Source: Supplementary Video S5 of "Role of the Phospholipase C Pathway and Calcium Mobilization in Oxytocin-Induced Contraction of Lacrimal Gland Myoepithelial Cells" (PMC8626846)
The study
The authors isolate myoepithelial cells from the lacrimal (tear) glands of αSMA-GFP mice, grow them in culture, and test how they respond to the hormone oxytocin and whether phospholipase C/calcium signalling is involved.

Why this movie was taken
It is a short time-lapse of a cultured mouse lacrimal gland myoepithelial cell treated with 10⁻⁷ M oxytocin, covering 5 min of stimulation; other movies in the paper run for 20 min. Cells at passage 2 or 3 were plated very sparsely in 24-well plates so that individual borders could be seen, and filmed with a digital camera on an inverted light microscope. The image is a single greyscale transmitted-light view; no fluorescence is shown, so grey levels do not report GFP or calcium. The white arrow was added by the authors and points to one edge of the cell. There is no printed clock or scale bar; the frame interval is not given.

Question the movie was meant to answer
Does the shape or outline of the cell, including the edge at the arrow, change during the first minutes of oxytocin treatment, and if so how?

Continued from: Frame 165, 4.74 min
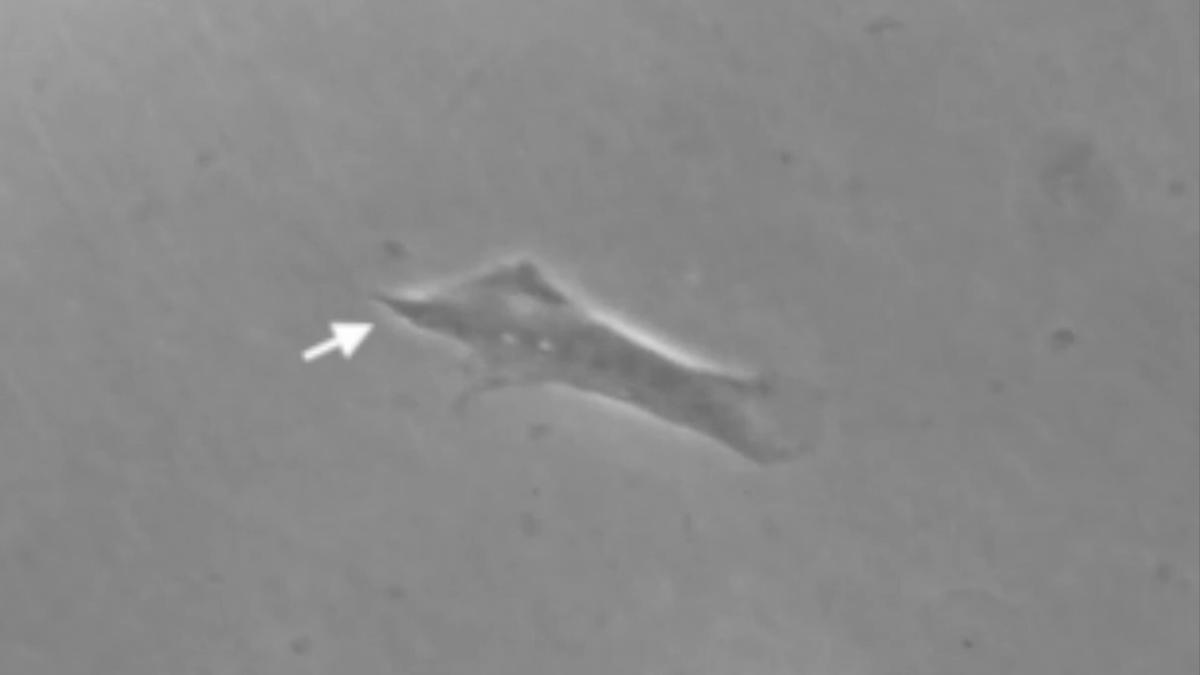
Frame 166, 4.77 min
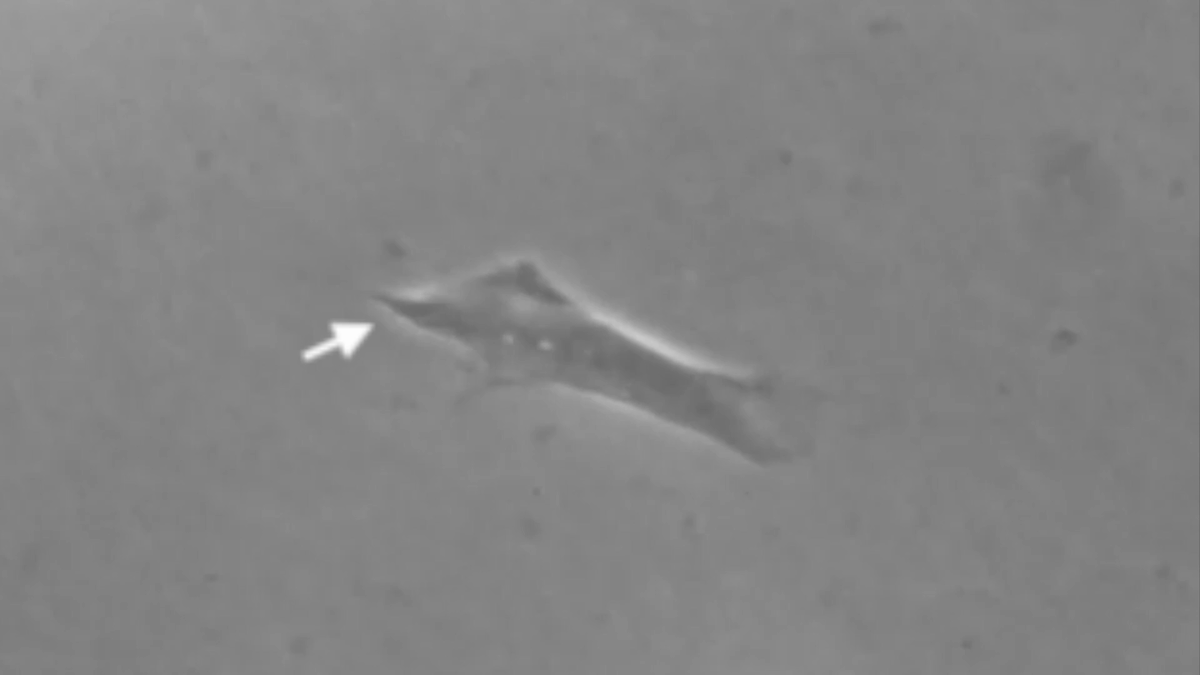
The cell stays retracted at the arrow, and this brief interval is too short to show more. The slender point and the slope behind it keep their shape. The upper corner, the nucleus-like body and the paired granules also stay where they were, so actomyosin has not gathered the cytoplasm between them in these couple of seconds.

The whole field darkened slightly at once, so the paler look of the flank process and far lamella is a change in lighting; their traceable parts have not drawn toward the cell body. A faint smudge lies between the tip's lower flank and the process; it is too weak to call a new protrusion and may be another passing particle. The free speck below the cell has drifted slightly farther while the cell stays fixed.

This adds little about oxytocin: the end remains withdrawn, and neither a pause nor continued slow retreat could be told apart over so short a time.

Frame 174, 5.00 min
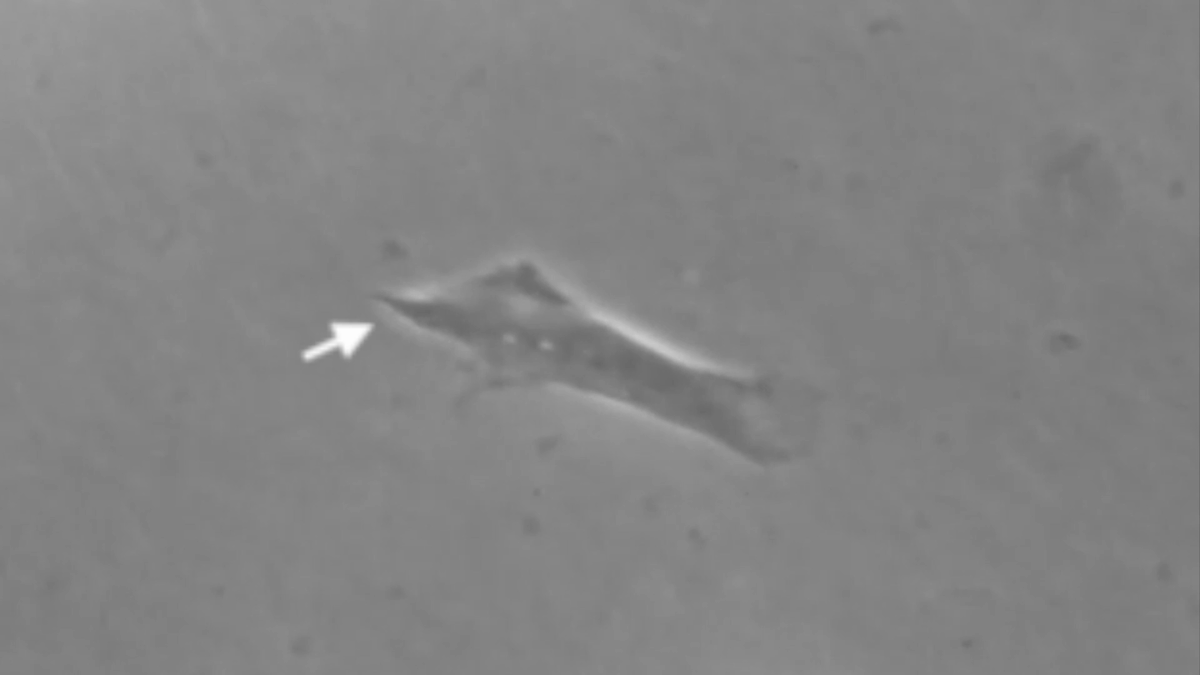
The cell ends the recording with its edge at the arrow clearly retracted, still withdrawing over these last seconds, while the rest of it stays spread. The blunt end of the first frame, with its lower corner, has become a slender point, and the edge there stands about 6% of the cell's length inside its early outline. Specks fixed to the dish and the upper corner have not moved, so this is retraction and not drift. The granules have shifted away from the arrow and the gap between them is wider than at the start. The far lamella still reaches about as far outward, with its lower rim slightly drawn up, and the flank process keeps its length. The faint smudge near the process has not become a protrusion.

The labels end at the stated five minutes, so they probably approximate real time. They still do not date the hormone's arrival.

The likeliest reading is that rising actomyosin tension is peeling the weakest adhesions first, before the body shortens. Ordinary edge turnover remains possible, since no untreated cell is shown. Calcium imaging could test for signalling and traction measurements for tension; this outline can do neither.

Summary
Myoepithelial cells use actomyosin to squeeze tear-gland acini. In other oxytocin-responsive muscle, phospholipase C and IP3-released calcium lie upstream of contraction (PMC9820280). On a dish the pull loads adhesions, so the cell can shorten only where these yield.

This cell yielded at one end. The blunt edge at the arrow, with a fine upper point and a lower corner, held its place for roughly the first 0.9 min. It then crept inward: nearly 1% of the cell's length by 1.53 min, about 2.7% by 3.32 min and 6% by 5.00 min, when only a slender point remained. The retreat sped up from about 0.7% to more than 2% of cell length per minute. The upper corner and nucleus-like body stayed put, and the far lamella kept its outward reach, though its lower rim probably drew up slightly between 3.3 and 3.7 min.

Uneven lighting around 0.06-0.12 min, perhaps a fluid disturbance, hid the far half but left no shape change.

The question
Yes, the outline changes: the edge at the arrow retracts, mainly on its lower side. Compare 0.00 or 0.14 min with 2.57, 3.32, 3.96 and 5.00 min. Specks fixed to the dish stay still, so stage drift does not explain it. Within five minutes this is a local retraction and not a whole-cell contraction.

A longer movie of the same cell (Supplementary Video S3) shows that it is the opening of one. The arrow end goes on to collapse into the body, and the cell finishes roughly 40% shorter with bright, thickened margins. The same laboratory scores contraction of such cells by their loss of perimeter 20 min after oxytocin (PMC9491489). That makes an oxytocin-driven contraction the likeliest reading. But no untreated cell is shown in these recordings and the hormone's arrival is not marked, so neither cause nor delay is established.

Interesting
1. The lower corner is lost while the upper point largely holds, and the retreat accelerates. Adhesions within one end may differ in strength, each loss loading those left, or tension may still be rising. I am confident of the shape change and its acceleration, less so of the cause. Live paxillin imaging with traction force microscopy, with and without oxytocin or a myosin inhibitor, would test it.

2. The paired granules move away from the arrow, the farther one more, so their gap widens by about a tenth by 5.00 min. Cytoplasm may be flowing or stretching toward the body ahead of the yielding edge, or these may be vesicles moving independently. Confidence is moderate; tracking beads or organelles, with untreated controls, would test it.

3. A dark band beside the upper corner becomes somewhat more distinct from about 2 min. It could be a thickening cortex or a stress-fibre bundle taking load, but its contrast varies with the lighting and it fades a little when the field darkens near the end. Confidence is low; live actin imaging with height measurement would tell.

